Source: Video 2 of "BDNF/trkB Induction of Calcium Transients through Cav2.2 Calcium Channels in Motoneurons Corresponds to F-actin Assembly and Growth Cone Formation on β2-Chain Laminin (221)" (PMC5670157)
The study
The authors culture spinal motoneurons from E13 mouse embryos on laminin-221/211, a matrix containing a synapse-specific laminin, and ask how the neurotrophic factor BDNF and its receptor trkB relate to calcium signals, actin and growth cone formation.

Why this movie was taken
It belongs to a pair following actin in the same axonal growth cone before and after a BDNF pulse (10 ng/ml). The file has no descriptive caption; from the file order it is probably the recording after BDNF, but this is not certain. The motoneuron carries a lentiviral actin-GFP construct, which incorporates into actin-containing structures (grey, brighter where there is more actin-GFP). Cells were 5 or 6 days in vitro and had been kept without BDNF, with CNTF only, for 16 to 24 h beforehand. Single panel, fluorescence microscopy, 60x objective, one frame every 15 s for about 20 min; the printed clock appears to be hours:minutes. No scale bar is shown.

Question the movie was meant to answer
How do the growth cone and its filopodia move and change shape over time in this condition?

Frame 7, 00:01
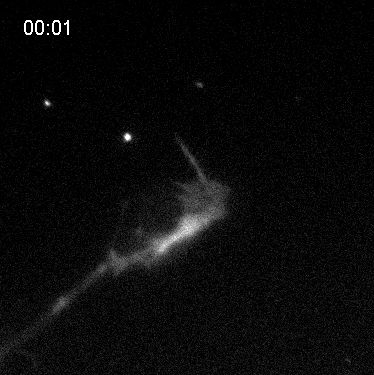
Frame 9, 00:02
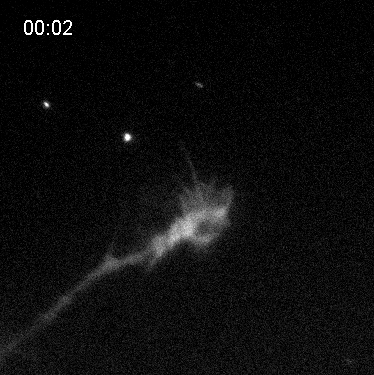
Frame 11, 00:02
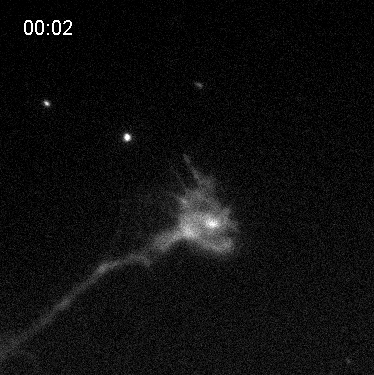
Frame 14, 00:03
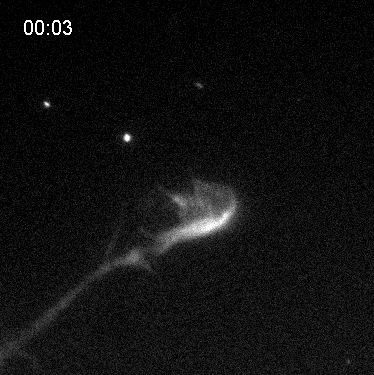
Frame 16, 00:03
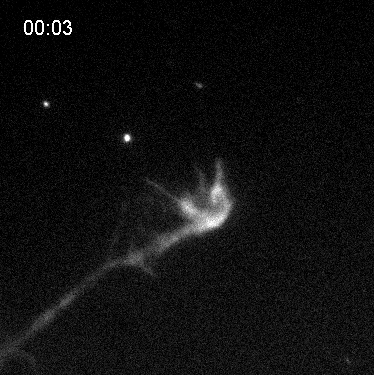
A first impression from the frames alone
A stationary second actin site persists behind the cone and protrudes by itself. Seen: the neck starts as a small patch in frame 7, becomes a wedge, then a mesh. It sends processes from both flanks (frames 14-24, 43, 55-61, 64-80) and stays in nearly the same place while the cone changes form many times. The notes place it on ground the cone occupied in the companion recording. Inference: retained adhesions or signalling left by the earlier cone keep an assembly site active; it could become a branch or a synaptic varicosity on this synapse-specific laminin. Established work links axonal actin patches and filopodia to branch initiation, but microtubule entry is not visible here.

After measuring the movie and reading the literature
Growth cone leaves an active patch behind
In one nerve cell, a spot of actin on ground the moving fibre tip had earlier covered stayed in one place for at least 14 minutes and put out thin protrusions while the tip worked on ahead of it.

The decisive tests are missing: there is one axon, no vehicle pulse, and no adhesion, microtubule or synaptic marker. What follows is a description of 1 site in 1 cell.

When a growth cone advances, the axon behind it normally narrows and becomes quiet. In this motoneuron one stretch does not. From about frame 12 a patch of actin builds on the neck, strengthens sharply between frames 17 and 25, then weakens but persists as a small mesh to the last frame, putting out thin processes from both flanks. After registration on three beads it is a separate peak in 57 of 57 frames from 24 to 80, carries on average 4.3 times the shaft actin, and drifts backward by only about 7 px. Control shaft gives 1.0-1.12, and the process detector that fires in 99% of frames at the site fires in none there. The observation is real. Its stated onset is not clean, because the display fades in over the first ten frames.

The companion movie suggests where the site comes from. The recordings align with 0.28 px residual, and Fig 7E confirms that Video1 is the same cone before BDNF. At its start the cone covers the future site. Its rear edge then moves forward to about that place, a spot remains there, and faint strands mark the cone's old upper edge. The simplest account is a piece of the cone's base left behind. It is not proven: the spot in Video1 is weak, the peak criterion used there also fires while the cone still covers the place, and the gap between recordings was not filmed. That kept adhesions or signalling hold the site is untested.

Two further results limit the idea. The site strengthens only minutes into the second recording, after BDNF, which raises axonal filopodia in hippocampal neurons; but the increase over Video1 is twofold in one measure and about 15% in another. And the same axon has a second lasting process-bearing site far behind the cone, where no pause was seen. Whether the site acts independently of the cone could not be decided. None of its processes became a branch.

The paper prints the structure in Fig 7E without remark and measures only the cone. Actin patches that give filopodia are established, and by its title a 1998 study, which could not be read, links branch-forming regions to cone pausing. This is a clear example of a known kind.

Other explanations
1. Ordinary axonal actin patch that happens to lie near the cone (25%). For: such patches give filopodia along axons; the second site on this axon shows that a cone pause was not seen to be required. Against: PMC8899016 calls these patches transient, while this one lasts at least 14 min and lies on earlier cone ground.
2. BDNF-induced protrusion as a contributor to the increase (25%, not exclusive with the others). For: Fig 7E confirms no pulse, then 5' BDNF; BDNF raises axonal filopodia in hippocampal neurons. Against: the spot predates BDNF; n=1, no vehicle; and the size of the increase depends on how it is measured: site/shaft 2.2 to 4.4 in one measure, but 3.7 to 4.3 in the other, where the Video1 shaft is faint and noisy.
3. Actin parcel shed by the cone tail or brought along the shaft (10%). For: the cone tail withdraws around frames 7-12 and bright shaft parcels exist. Against: no arriving front was resolved at frames 17-25; site versus proximal shaft p 0.50-0.81.
4. Imaging artefact (below 5%). Against: control shaft is flat, the large bead shows no matching trend after the first frames. One bead-site correlation over lags gave p=0.045 in one of three windows (the others 0.51 and 0.25), so small focus effects on brightness are possible; they cannot make a separate mesh with processes.

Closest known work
Nearest opened: PMC8899016 (passages). Transient axonal actin patches are platforms for filopodia; NGF raises their rate; a branch needs microtubule entry. Same: a local actin meshwork giving filopodia. Different: sensory axons, transient, not tied to a former cone position. What is left as new is one example of a long-lasting site on ground the cone had covered, in a motoneuron on laminin-221/211.
PMC8610419 (passages): cortical axon patches, some giving filopodia; cites that larger, more stable patches go with protrusions in vivo. Different: 1-5 min movies, no cone history in the passages read.
PMC2696597 (passages): BDNF raises axonal filopodia in hippocampal neurons through Eps8. Different: neuron type, no cone remnant in the passages read.
PMC6793021 (Szebenyi 1998, 'Interstitial branches develop from active regions of the axon demarcated by the primary growth cone during pausing behaviors'): tried, not in the open collection; known only by its title in the reference list of PMC3871609. By title it is the closest idea and may already cover this one.
PMC3871609 (passages): cortical axons pause after stimulation; used only for that citation.

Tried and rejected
Cone-site coupling: lagged r=0.59 (site after cone by 45 s) with a narrow cone window. With the full cone and phase surrogates p was 0.08, 0.53 and 0.22 in three windows and the sign changed. Neither coupling nor independence is claimed.
Supply from the shaft: p 0.50-0.81.
Doubling after BDNF: 2.2 to 4.4 did not hold in the other measure, 3.7 to 4.3. Scaling by a dim bead gave 4.9 to 10.8, but the three beads changed by different factors (0.53-0.74), so it is not trusted. Narrowed to 'stronger, by an uncertain amount'.
Separate-peak count in Video1 (36 of 41): criterion too loose, see best_explanation.
First Video1 bead check used wrong coordinates, redone by tracking. Frame-difference values in a check are invalid (8-bit wrap-around). The lower-process detector caps at 35 px, so lengths at frames 55-61 are underestimates.

